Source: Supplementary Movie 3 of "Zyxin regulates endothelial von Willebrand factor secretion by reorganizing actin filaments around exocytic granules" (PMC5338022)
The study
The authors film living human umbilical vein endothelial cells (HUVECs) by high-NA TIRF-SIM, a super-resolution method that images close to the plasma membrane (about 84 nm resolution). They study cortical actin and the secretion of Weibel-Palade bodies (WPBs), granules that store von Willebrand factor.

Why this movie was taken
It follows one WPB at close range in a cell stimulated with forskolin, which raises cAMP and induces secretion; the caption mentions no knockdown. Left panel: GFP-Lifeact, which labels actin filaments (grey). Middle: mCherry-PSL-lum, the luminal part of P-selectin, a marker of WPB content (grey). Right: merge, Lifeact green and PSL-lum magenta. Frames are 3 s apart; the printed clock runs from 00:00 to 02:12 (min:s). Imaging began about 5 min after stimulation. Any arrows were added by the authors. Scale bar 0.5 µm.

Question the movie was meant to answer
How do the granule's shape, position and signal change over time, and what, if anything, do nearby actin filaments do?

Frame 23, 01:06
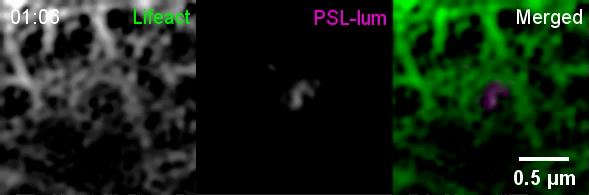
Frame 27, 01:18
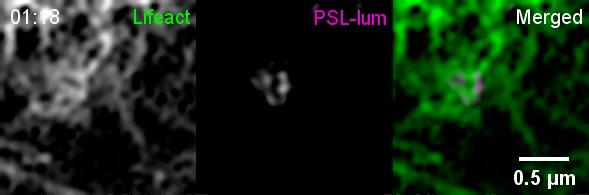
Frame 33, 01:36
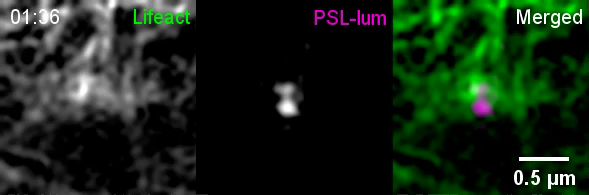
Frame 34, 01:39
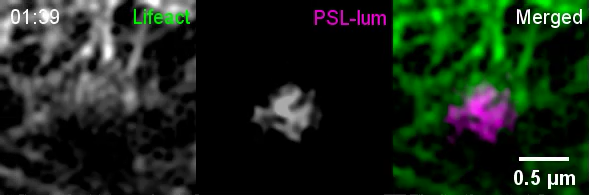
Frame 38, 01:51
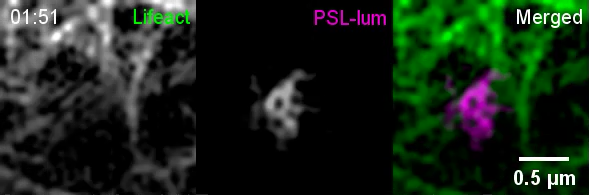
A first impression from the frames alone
A second, denser actin assembly covers the granule as a cloud, peaks just before the spread and breaks up with it. Seen: from 01:15 Lifeact forms a patch that overlies the residue as well as surrounding it. It reaches almost four times the surrounding level at 01:27-01:36, then falls to about 2.3 times in the same 3 s in which PSL-lum spreads, and keeps falling. No closed ring tightens. Known: other work describes contractile actomyosin rings on fused WPBs. Inference: expulsion may be driven by a dense covering shell or a polymerisation push, not a visibly closing ring. Alternatively the cover is a barrier whose breakdown permits release. The 3 s interval cannot order breakup and spread.

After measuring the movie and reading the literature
Actin patch over granule thins at release
In two of seven or eight granule bursts examined, actin built into a dense patch over the granule and thinned within seconds of the contents spreading, most simply a variable form of the known actin coat, and not something every burst needs.

What is missing comes first. The causal reading needs acute inhibition, a myosin marker and sub-second imaging; none can be run here. Two tests that could be run went against a general or contractile reading: the patch grows without shrinking until just before the spread, and 0 of 5 VWF spreads in Movie 4 show it.

Weibel-Palade bodies are rod-shaped granules that round up on fusion and may be squeezed by an actin coat (established knowledge). In this movie the described sequence is real. After rounding, actin forms a hollow coat and thins by 01:06. From 01:15 it becomes a filled patch over the dim PSL-lum residue, with inside/rim ratio going from 0.42-0.90 to 1.07-1.23. Disc brightness peaks at 147 against a control maximum of 107, is 125 at 01:36 and 81 at 01:39, when PSL-lum spreads. 'Second assembly' is too strong, because actin never returns fully to its starting level; fold values are soft because the Lifeact median is almost constant. At 01:36 cargo has already doubled at the lower patch edge.

One event in Movie 2 repeats the order, with cargo again rising slightly before actin falls. So the count is 2 of 7-8 spreads examined; both are PSL-lum events, and Movie 2 was not searched exhaustively. In the VWF movies one or two granules (possibly one granule filmed in both) keep an open ring, and two spread almost without actin. The zyxin-knockdown granule shows neither patch nor spread. Dense spots also occur without release.

The paper shows the patch and spread in Fig. 2a and probably a second in Fig. 2g, and draws contraction in Fig. 8; the text does not describe the filled patch. Supp. Fig. 3c has the opposite order, actin spot after puncta, and Supp. Fig. 5 shows granule retraction and re-approach, so depth change is a live rival. Published coats contract and disassemble as VWF is expelled, and only 15-65% of fusions recruit one, so absence in some spreads is expected.

I conclude that the patch is most likely a variable form of the known coat (about 75%). Contraction (35%), polymerisation push (25%) and depth effects (20%) remain unresolved as mechanism. What is left as new is an appearance in two events; interest is low.

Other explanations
1. Polymerising covering shell that pushes (about 25% as mechanism). For: area and total Lifeact rise with constant radius, cargo leaves to one side. Untested: no G-actin or nucleator signal in this movie.
2. Barrier whose breakdown permits release (about 10%). For: loss and spread share 3 s. Against: PSL rises while actin is near peak in 2 of 2 patch events; shZyxin has no patch yet no release.
3. Depth movement or membrane deformation in TIRF (about 20%). For: Supp. Fig. 5 measures retraction after fusion then re-approach before VWF spread, which could bring coat and then cargo into the field. Against: PSL stays dim for about 20 s while Lifeact rises.
4. Unrelated cortical fluctuation or display effect (about 7%). For: dense spots arise without release, e.g. s3 frame 145. Against: above 1,890 control discs in the main movie. 
The rest is undecided; shares for mechanism include the 35% for contraction.

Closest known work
Nearest: PMC13200706 (opened, passages): transient ring or coat, about 20 s, contraction coincides with VWF expulsion, then disassembly. Same sequence; differs in confocal, PMA, and no filled patch in the passages read. Left as new: only the filled, off-centre appearance in 2 events.
PMC6166140 (opened, passages): same markers; CCE blocks ring and VWF release; 15-65% of fusions recruit a ring, so ringless spreads are expected.
PMC4359923 (opened, passages): lamellar-body coats, myosin, cofilin, alpha-actinin; different cell.
PMC8794916 (abstract only). PMC3160584 could not be opened.

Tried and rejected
- Residue-centred rings jump with the PSL centroid; fixed discs also used.
- s3 frame 145 spot: beside a moving intact granule, no release; a counterexample to specificity.
- s3 candidate C: no patch in the crop.
- s5 has repeated frames (56-59) and noisier mCherry-Lifeact, so a faint patch could be missed; the ring in the same movie shows that coats are detectable.
- Matching Fig. 2b to this movie by frame count: unresolved.

